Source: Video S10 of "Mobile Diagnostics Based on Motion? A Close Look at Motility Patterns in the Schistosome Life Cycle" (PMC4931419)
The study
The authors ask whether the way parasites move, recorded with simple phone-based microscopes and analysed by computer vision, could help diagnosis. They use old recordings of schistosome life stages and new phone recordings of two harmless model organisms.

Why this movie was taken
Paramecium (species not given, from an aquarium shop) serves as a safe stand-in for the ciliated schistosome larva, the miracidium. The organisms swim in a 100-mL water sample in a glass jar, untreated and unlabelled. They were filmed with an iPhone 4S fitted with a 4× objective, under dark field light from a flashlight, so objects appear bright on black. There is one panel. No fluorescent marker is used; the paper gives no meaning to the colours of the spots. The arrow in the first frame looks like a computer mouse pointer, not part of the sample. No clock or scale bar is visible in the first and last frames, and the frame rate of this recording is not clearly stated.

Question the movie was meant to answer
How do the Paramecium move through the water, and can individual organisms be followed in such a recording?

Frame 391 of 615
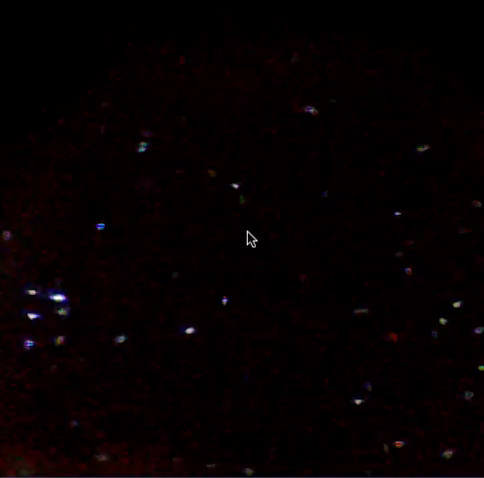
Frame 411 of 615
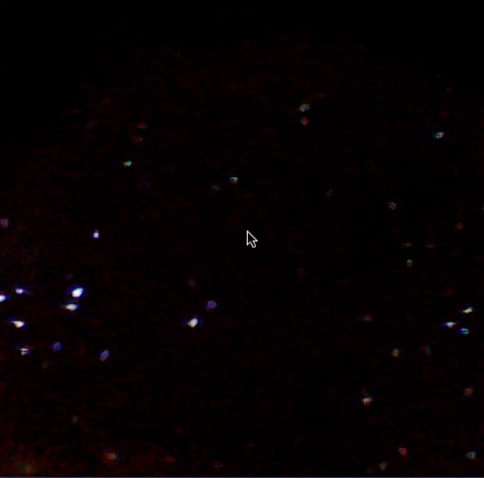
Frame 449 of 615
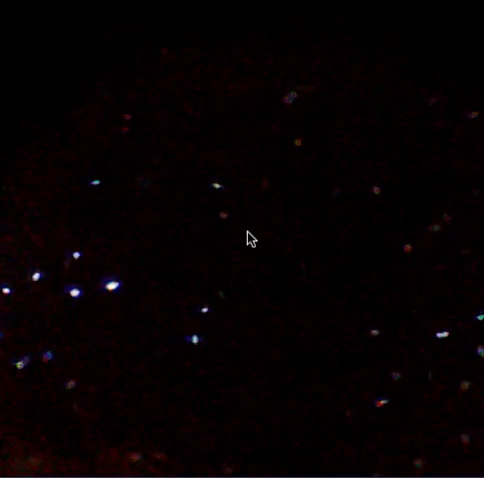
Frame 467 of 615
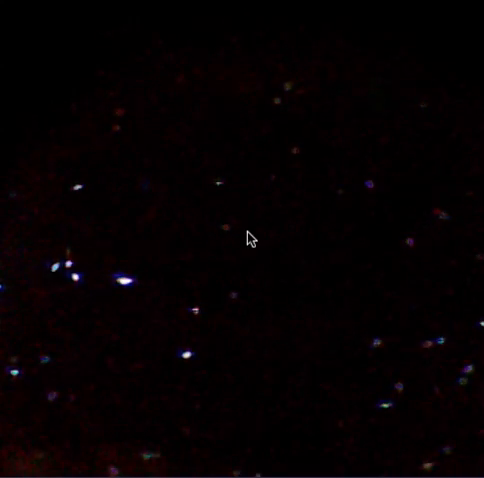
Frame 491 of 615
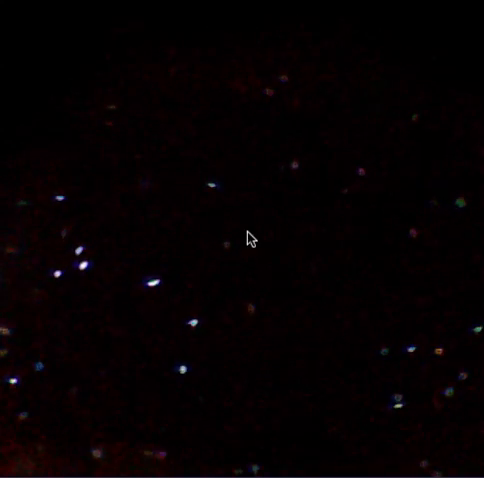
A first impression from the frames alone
The only clear back-up happens at about the closest approach to an oncoming neighbour, without visible contact. The notes treat the reversal at about 415-421 as possibly spontaneous because no neighbour touches the cell. The sheets show that the gap between this cell and the oncoming pausing cell shrinks through 386, 391, 404 and 411. It is smallest around 411-422, at roughly two body lengths, and then opens slowly. The climber was heading toward that neighbour and backed up just at this point. Paramecium's avoiding reaction is classically triggered by anterior contact, and it can also arise spontaneously or from chemical or thermal stimuli. A response to a neighbour's flow field at a distance would be unusual. This is one event in projection, so coincidence or separation in depth is quite possible.

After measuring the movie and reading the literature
One Paramecium backs up near another: probably coincidence
One swimming Paramecium stops, backs up and leaves in a new direction when another cell appears about two body lengths away, but 15 of 25 sharp turns in this movie had no neighbour close ahead, so this looks like an ordinary avoiding reaction that happened near a neighbour in a flat, crowded view.

What cannot be tested comes first: one camera view gives no depth, and flow, chemical cues and true contact are invisible. The cause of this single event is not shown.

The movement itself is real. The bright cell climbs until frame 415, moves backwards about 4.6 px by 421, nearly halts while its spot rotates, and leaves on a course changed by 134-149 degrees. The rest of the field does not jump with it. This is the known sequence of the Paramecium avoiding reaction.

The neighbour is where the first reader put it, straight ahead. The gap falls from about 50 px at 385 to 22.9 px at 415, then widens: about 2.8 body lengths centre to centre, roughly 1.9 edge to edge. No contact is visible. The neighbour's "pauses" are cusps of a helical path about 40 frames apart.

Two parts of the claim weaken. This is not the only back-up: 25 sharp turns survive a filter for tracking errors. And the gap minimum at the reversal is partly automatic; extrapolated straight on, the cells would have come to 10.3 px about 23 frames later.

Is a neighbour ahead linked to turning? Fifteen of 25 turns had none within 26 px ahead beforehand. Ten had one, against 7.0 expected at random times (p = 0.10), or 9 of 22 against 6.7 at nearby times (p = 0.15). A stricter test at the turn peak gave 5 of 25 against 15% (p = 0.32). Approaches with a neighbour ahead contained a turn in 7 of 88 cases against a 4.3% base rate (p = 0.085). None is significant, but all lean the same way. The unfiltered test was strongly positive (37% versus 17%); I distrust it because close cells swap identity, though the filter also removes real contacts. The climber ignored two closer cells ahead of it earlier, at 7.3 and 14.4 px. The sample is too small to exclude a modest effect.

Published work makes coincidence easy: spontaneous reversals occur about 0.165 times per second in P. tetraurelia, and turns in P. caudatum follow a random rate. Near pillars, non-contact passes gave deflection; about 10% of contacts, and reportedly less than 5% of collisions between free cells, trigger the reaction (the last second-hand).

The source passages read describe only Paramecium waveforms. Figure 7 does not show the event. The overlay video draws it as track 77 without comment and is the same recording, so there is no independent repeat.

Verdict: one real avoiding reaction with a real projected near-approach; sensing at a distance is unsupported and unlikely, but not excluded.

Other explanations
1. Response to the neighbour without contact (flow or chemical cue): about 0.10. For: heading straight at it, timing, and weak leanings in all turn counts. Against: no count reaches significance after the swap filter (p 0.10, 0.15, 0.32); two closer projected passes with the other cell ahead were ignored; passes near a pillar without contact gave linear deflection in P. tetraurelia. Untestable: depth. 
2. Contact with something unseen, such as debris or a very faint cell: about 0.14. For: dark field, low resolution, a faint third cell nearby. Against: nothing seen at the climber's tip. 
3. Helical swimming in projection rather than true backing: about 0.05. For: both paths are wavy, with the neighbour's cusps about 40 frames apart explaining its apparent pauses. Against: the climber's earlier cusps do not reverse it and its course changes permanently by 134-149 degrees. 
4. Camera jerk, dropped or spliced frames: below 0.01 (near-duplicate frames only from 547 on).

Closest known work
Nearest opened: PMC10206458 (passages), P. tetraurelia among pillars. Same: backing then reorientation; spontaneous reactions (0.165 Hz) separated from obstacle-triggered ones by distance, with about a four-fold rise next to pillars; about 10% of contacts trigger one; non-contact passes give deflection. Differs: fixed pillars, not neighbours. It cites Ishikawa & Hota (J Exp Biol 2006, 'Interaction of two swimming Paramecia') for avoiding reactions in less than 5% of collisions between two free cells: the direct precedent, known to me second-hand only, not found in PMC and not opened. 
PMC11146437 (opened): random-rate turns of 90 degrees or more in P. caudatum; neighbours not examined. 
PMC8208649 (passages opened): review of the avoiding reaction, and of attraction between cells via CO2. 
PMC5832702 (not opened, abstract): Tetrahymena leaving a dead end more by hydrodynamics than by biological reaction. 
Left as new: nothing established; only the untested idea of a reaction to a neighbour before contact.

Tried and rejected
First back-up detector was swamped by false detections on the bottom border; border excluded later. Unfiltered turn statistics not trusted because close cells swap identity. My earlier example of a turn without a neighbour (track 97 at 203) was withdrawn: at the peak nothing was within 54 px ahead, but a neighbour was within 26 px ahead during the preceding window. The pass of track 225 was withdrawn as a negative case because that cell was behind. Camera jerk tested and rejected. S11 at full frame rate was tried for timing, but labels cover the cells. No physical speeds: no scale, uncertain frame rate.

